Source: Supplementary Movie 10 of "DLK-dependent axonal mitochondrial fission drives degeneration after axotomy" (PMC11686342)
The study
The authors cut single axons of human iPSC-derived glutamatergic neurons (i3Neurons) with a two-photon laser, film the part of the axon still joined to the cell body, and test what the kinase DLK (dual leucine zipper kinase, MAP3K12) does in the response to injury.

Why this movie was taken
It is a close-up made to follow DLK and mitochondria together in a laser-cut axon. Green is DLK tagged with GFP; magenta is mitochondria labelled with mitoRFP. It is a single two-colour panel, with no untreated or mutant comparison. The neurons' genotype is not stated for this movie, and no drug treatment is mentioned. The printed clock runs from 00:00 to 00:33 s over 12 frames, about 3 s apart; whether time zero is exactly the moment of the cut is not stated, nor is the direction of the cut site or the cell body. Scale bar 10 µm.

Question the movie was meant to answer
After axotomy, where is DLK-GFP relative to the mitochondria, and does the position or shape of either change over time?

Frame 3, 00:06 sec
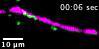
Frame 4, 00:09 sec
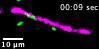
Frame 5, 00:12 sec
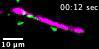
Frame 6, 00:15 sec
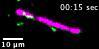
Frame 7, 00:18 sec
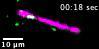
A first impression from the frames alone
Mitochondria compact by about a third between two DLK clusters that do not come closer together. Seen: the mitochondrial span falls from about 44 to 28-29 µm between 00:06 and 00:24, while the two DLK clusters stay about 12-13 µm apart. Uniform shortening of the whole axon would have drawn the clusters together by several micrometres. Inference: the mitochondria contract or bunch inside a shaft that does not shorten locally, so mitochondria and DLK carriers are held by different structures. DLK would then act as a fixed mark past which mitochondria are reeled in. The argument fails if the second punctum lies in another neurite.

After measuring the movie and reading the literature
Cut-axon mitochondria shrink; DLK marks prove little
After a nerve fibre is cut its mitochondria shorten by about a third while two DLK spots stay about 13–14 µm apart, but one spot rides on a mitochondrion and the other lies to the side, so in this one movie the spots cannot show whether the fibre itself shortens.

The decisive test, a labelled shaft with fixed marks, does not exist for this movie, and no uncut control or BAPTA movie was examined. What follows is limited by that.

The two raw numbers are right, in one axon. The mitochondrial train shortens from 45.3 to 29.2 µm between frames 3 and 9, at all four thresholds, while the DLK clusters stay 13.1–14.4 µm apart. Uniform contraction would have brought them to about 9 µm.

The reading built on them is weaker. The span is lost at mitochondrial ends outside the clusters, not between them. Cluster 1 sits on the mitochondrion beside the future break and is then carried about 3 µm with the fragment. Cluster 2 keeps its place but lies 2.2–2.8 µm off the mitochondrial axis in all seven frames, with a dark gap, and does not share the mitochondrion's lateral motion. It may be in another neurite, though it is nearer at the start and touches at the end. A waist approaching cluster 2 fits slip, but fits uneven mitochondrial contraction as well.

The broader idea, mitochondria shortening in place, stands on the companion movies. Of mitochondria over 2 µm before the cut, 8 of 8 tracked in Movie 1, 6 of 6 in Movie 15 and 6 of 7 in the DLK-knockout Movie 12 shortened by at least a fifth; before the cut only 1 of 21 did. Positions along the axon mapped before-to-after with slopes of 0.987–1.004. Against this, some individual spacings changed, Movie 11 could not be tracked (2 of 16), and in Movies 12 and 15 much of the shortening took minutes rather than seconds. Three axons, one per condition, do not show that the Movie 10 shaft keeps its length, nor what causes the shortening.

It is also largely known. The source paper reports 'rapid shrinkage' after axotomy, plots sizes and prints this axon in Fig. 2a. Supplementary Figs 1 and 2 add calcium, BAPTA and uninjured co-transport, but no strain. The nearest outside paper opened, PMC4802380, describes contraction and permanent rounding after nerve crush.

Two leads remain. Fig. 2a labels as 0, 3, 6 and 9 s what the movie clocks at 0, 12, 24 and 33 s, so speeds are unsafe. And shortening in the knockout axon hints that it may be partly separable from DLK-dependent fission; that is one axon, slow, uncontrolled for bleaching, and PMC8209475 found shortening blocked by mDivi-1.

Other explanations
1. DLK carriers held by a structure independent of mitochondria, about 10%. For: cluster 2 holds x about 54 while the waist approaches it. Against: cluster 1 travels with the fragment; cluster 2 is off axis for 7 of 7 frames in 3-9.
2. Cluster 2 in a neighbouring neurite or outside the labelled shaft, about 50% (compatible with the best explanation). For: dark gap, no lateral co-motion, other off-axis green spots. Against: nearer at frames 1 and 10-12 and overlapping at 12. Undecidable without a membrane label.
3. Uneven mitochondrial strain with no slip, about 30% (also compatible): ends retract towards a near-stationary break beside cluster 1.
4. Shortening of the whole axon, about 10%: slopes of 0.987-1.004 in three other axons speak against it, but not directly for this one; the tip does retreat near the cut in the calcium movie.
5. Focus loss, bleaching or display scaling as main cause, about 5%: summed red falls 21% in frames 3-9, which counts for it; threshold-stable span and sharp ends count against, and Fig. 2a shows the same shapes.

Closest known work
PMC11686342 (opened; source): same axon printed, rapid shrinkage stated and sized. Left over: spacing of mitochondria and DLK clusters, not measured there.
PMC4802380 (opened; nearest outside paper): mouse intercostal axons; mitochondrial contractions with shortening and re-elongation, pearl-on-string form in long ones, permanent rounding spreading from nerve crush (about 61%). Same: shortening and rounding after axon injury. Differs: mouse, crush, redox sensor, no DLK.
PMC8209475 (opened): shortening 30 min or later after axotomy in chick and rat neurons, blocked by mDivi-1. Differs: slower sampling, attributed to Drp1 fission; this speaks against fission-free shortening.
PMC9915495 (preprint; not opened). Searches 21, 22, 28, 29, 34, 35 showed no use of DLK puncta as strain marks.

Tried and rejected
Summed red as a conservation test (saturated; falls 21%). Red+blue average for span (picked up off-axis signal; replaced). Only two mitochondrial waists were followable as internal marks. Cross-movie tracking: first version gave no output; second started at frame 4 with no pre-cut control and in Movie 12 mis-measured one object (2.7 then 5.0 µm); superseded by a check, whose same object still reads 2.6 at frame 1 and 5.0 at frame 5. Movie 11 tracking failed (2 of 16). My earlier statement that cluster 2 drifts alongside the mitochondrion was wrong and is withdrawn.

